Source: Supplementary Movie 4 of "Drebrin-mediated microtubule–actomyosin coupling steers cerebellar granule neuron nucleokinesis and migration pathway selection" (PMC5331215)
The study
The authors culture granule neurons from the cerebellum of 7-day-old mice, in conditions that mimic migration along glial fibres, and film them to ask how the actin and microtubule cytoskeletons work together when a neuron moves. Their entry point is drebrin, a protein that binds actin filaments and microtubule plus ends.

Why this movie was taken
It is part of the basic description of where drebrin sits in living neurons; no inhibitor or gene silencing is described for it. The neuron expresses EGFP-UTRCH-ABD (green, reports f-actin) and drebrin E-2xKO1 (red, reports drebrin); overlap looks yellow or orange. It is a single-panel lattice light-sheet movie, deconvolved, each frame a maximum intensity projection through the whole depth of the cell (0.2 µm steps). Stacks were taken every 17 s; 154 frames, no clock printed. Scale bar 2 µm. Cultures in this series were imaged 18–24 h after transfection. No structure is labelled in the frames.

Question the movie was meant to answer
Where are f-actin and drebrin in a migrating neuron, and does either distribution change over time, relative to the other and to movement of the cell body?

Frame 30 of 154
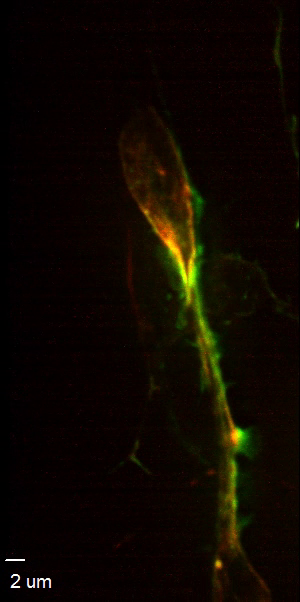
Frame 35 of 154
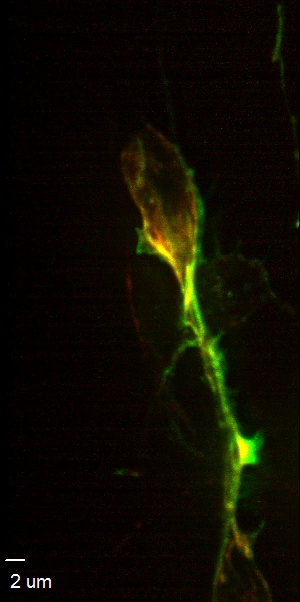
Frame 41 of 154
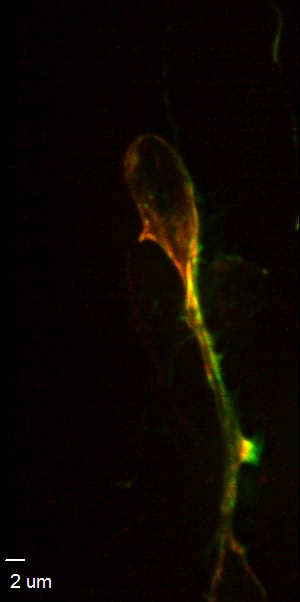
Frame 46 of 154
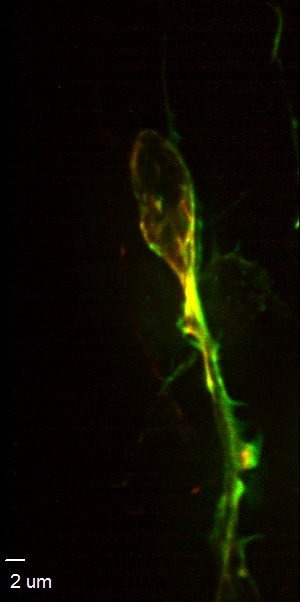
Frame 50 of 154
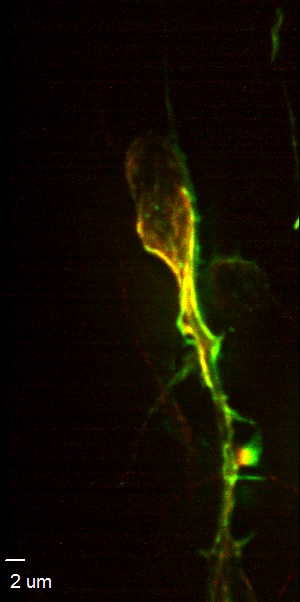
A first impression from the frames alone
The drebrin-poor wall may be a separate neurite used as a track. Seen: an f-actin-rich layer lies outside the drebrin-lined wall of the soma as early as frames 18-30. As the soma leaves, a thin fibre is revealed behind it in line with that layer, and by frames 110-154 it runs along the soma flank into the drebrin-poor wall. Farther along, two strands separate with a gap and the fan sits on the drebrin-poor one. The fan stays within a few µm while the soma travels roughly 15 µm. Inference: two adjacent neurites with different drebrin content, perhaps from cells expressing different amounts. If so, the fan and many of the drebrin-poor protrusions are responses of the track, and the two-sided polarity is partly two cells side by side.

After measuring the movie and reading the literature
Migrating neuron may slide along another neurite
In one filmed neuron, the actin-rich, drebrin-poor edge is probably a second thin nerve process lying against it, because a fibre with the same low drebrin content continues past the back of the cell body beside the cell's own tail; whose process it is was not tested.

Granule neurons in these cultures are expected to crawl along glial fibres. This one neuron looks two-sided: drebrin lines one side, f-actin with little drebrin the other, and an actin fan projects from the drebrin-poor side. Is that one polarised cell, or two processes side by side?

The deciding tests, depth sections and membrane labels of two colours, cannot be run on projections. Continuity through the bright merged stretch, independent movement of the strands and use as a substrate were not tested.

What can be measured favours two processes, at about 70%. A thin actin-positive fibre lies behind the soma beside the soma's own tail, with a dark wedge between. At similar actin brightness its drebrin/actin ratio is half the tail's (0.36 against 0.74; lower in 62 of 67 frames), and the fan-side flank late in the movie is similar (0.31, other wall 0.88). At row 210 a drebrin-poor ridge lies outside a drebrin-rich one in 23 of 25 early frames and in 24 of 35 of the next epoch. On the other wall such a ridge was found in 0 of 87 pairs, though only frames 96-154 were examined. Farther along, two strands part; the right has less drebrin in 95% of 134 profiles. The channels agree within 0.2 px.

Several measurements go the other way. The fan-side flank was 0.98 in frames 31-85, perhaps because the cell's drebrin domain was passing. Before frame 61 only one ridge was resolved near the fan in 59 of 60 frames. Three ridges, the pattern hardest to get from a single tube, appear in only 14 of the last 59 frames. A backward branch of the same neuron is not excluded.

Parts of the first reading fall. The fibre cannot be seen before frame 26 because the green background is clipped to black, so its revealing is not evidence. Unequal expression is unnecessary: an unrelated thin fibre has 0.36 and the bottom soma 1.03. A still fan identifies no track; Movie 6 has drebrin-poor filopodia on an apparently single process, and this fan's core was itself drebrin-rich early.

Whose neurite it is remains open. By eye the strand joins the bottom cell in frames 132-154, but just above that cell only one ridge is resolved in 25 of 29 frames.

Fig. 2b prints the fibre without discussing it. Granule neurons migrating along neighbours are known. None of four other movies showed the arrangement. What is left is a caution about this cell: its drebrin-poor side may not be its own.

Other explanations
(a) One hollow process whose two walls differ in drebrin (about 12%). For: the paper shows two sub-membrane collars, Movie 7 shows two parallel lines, and most profiles here show two ridges or one, not three. Against: both Movie 7 lines are drebrin-rich; three ridges in 14 of 59 frames at row 470; the fibre continues behind the soma.
(b) The cell's own second trailing process, axon, retraction fibre or a backward branch of its leading process (about 18%). For: first seen at the rear-right shoulder; Movies 3 and 6 have own trailing processes; low drebrin also fits an own axon. Against: there is another tail with twice the ratio; the fibre reaches row 22, beyond the frame-1 soma rear (about y 55); a drebrin-poor ridge lay ahead of the soma from frame 1. A backward branch is not excluded.
(c) Channel offset: rejected (at most 0.2 px). Display black level explains why the fibre is unseen before frame 26.
(d) Still fan as proof of a track: not discriminating; protrusions on the cell's own attached process would also stay still, and other right-flank protrusions do.

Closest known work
Nearest opened: PMC2766073 (passages read), zebrafish granule neurons migrating in homotypic, glia-independent chains. Same: granule neurons in contact with migrating neighbours. Different: in vivo, cadherin-2, no f-actin/drebrin. Left as new: only that in this one published cell the drebrin-poor side is probably a second neurite.
PMC5331215 (opened): same movie; does not treat the fibre.
PMC4289176 (passages read): granule neurons on glia; says leading processes adhere to substrates such as glia and axons, Cadm3 at neuron-neuron and neuron-glial contacts, and neighbours sometimes had to be cut off by hand in segmentation.
PMC4245908 (search opening only): axophilic migration of GnRH neurons.
PMC3356577, PMC4422745 (search openings only): drebrin in other migrating neurons.

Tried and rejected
Channel misregistration. Fibre appearance time: untestable before frame 26, clipped black level. Expression difference: not supported. Fan stationarity: not discriminating. Bottom-cell ownership: by eye only, and row 510 does not resolve two strands. Left-wall control covers frames 96-154 only and uses a stricter criterion (outer below 0.6 times inner) than the right-side counts. Centroid offset in other movies: discarded; labels differ, and the Movie 7 row compared red with itself. First ratio script stopped on an index error and was rerun. No z stacks.

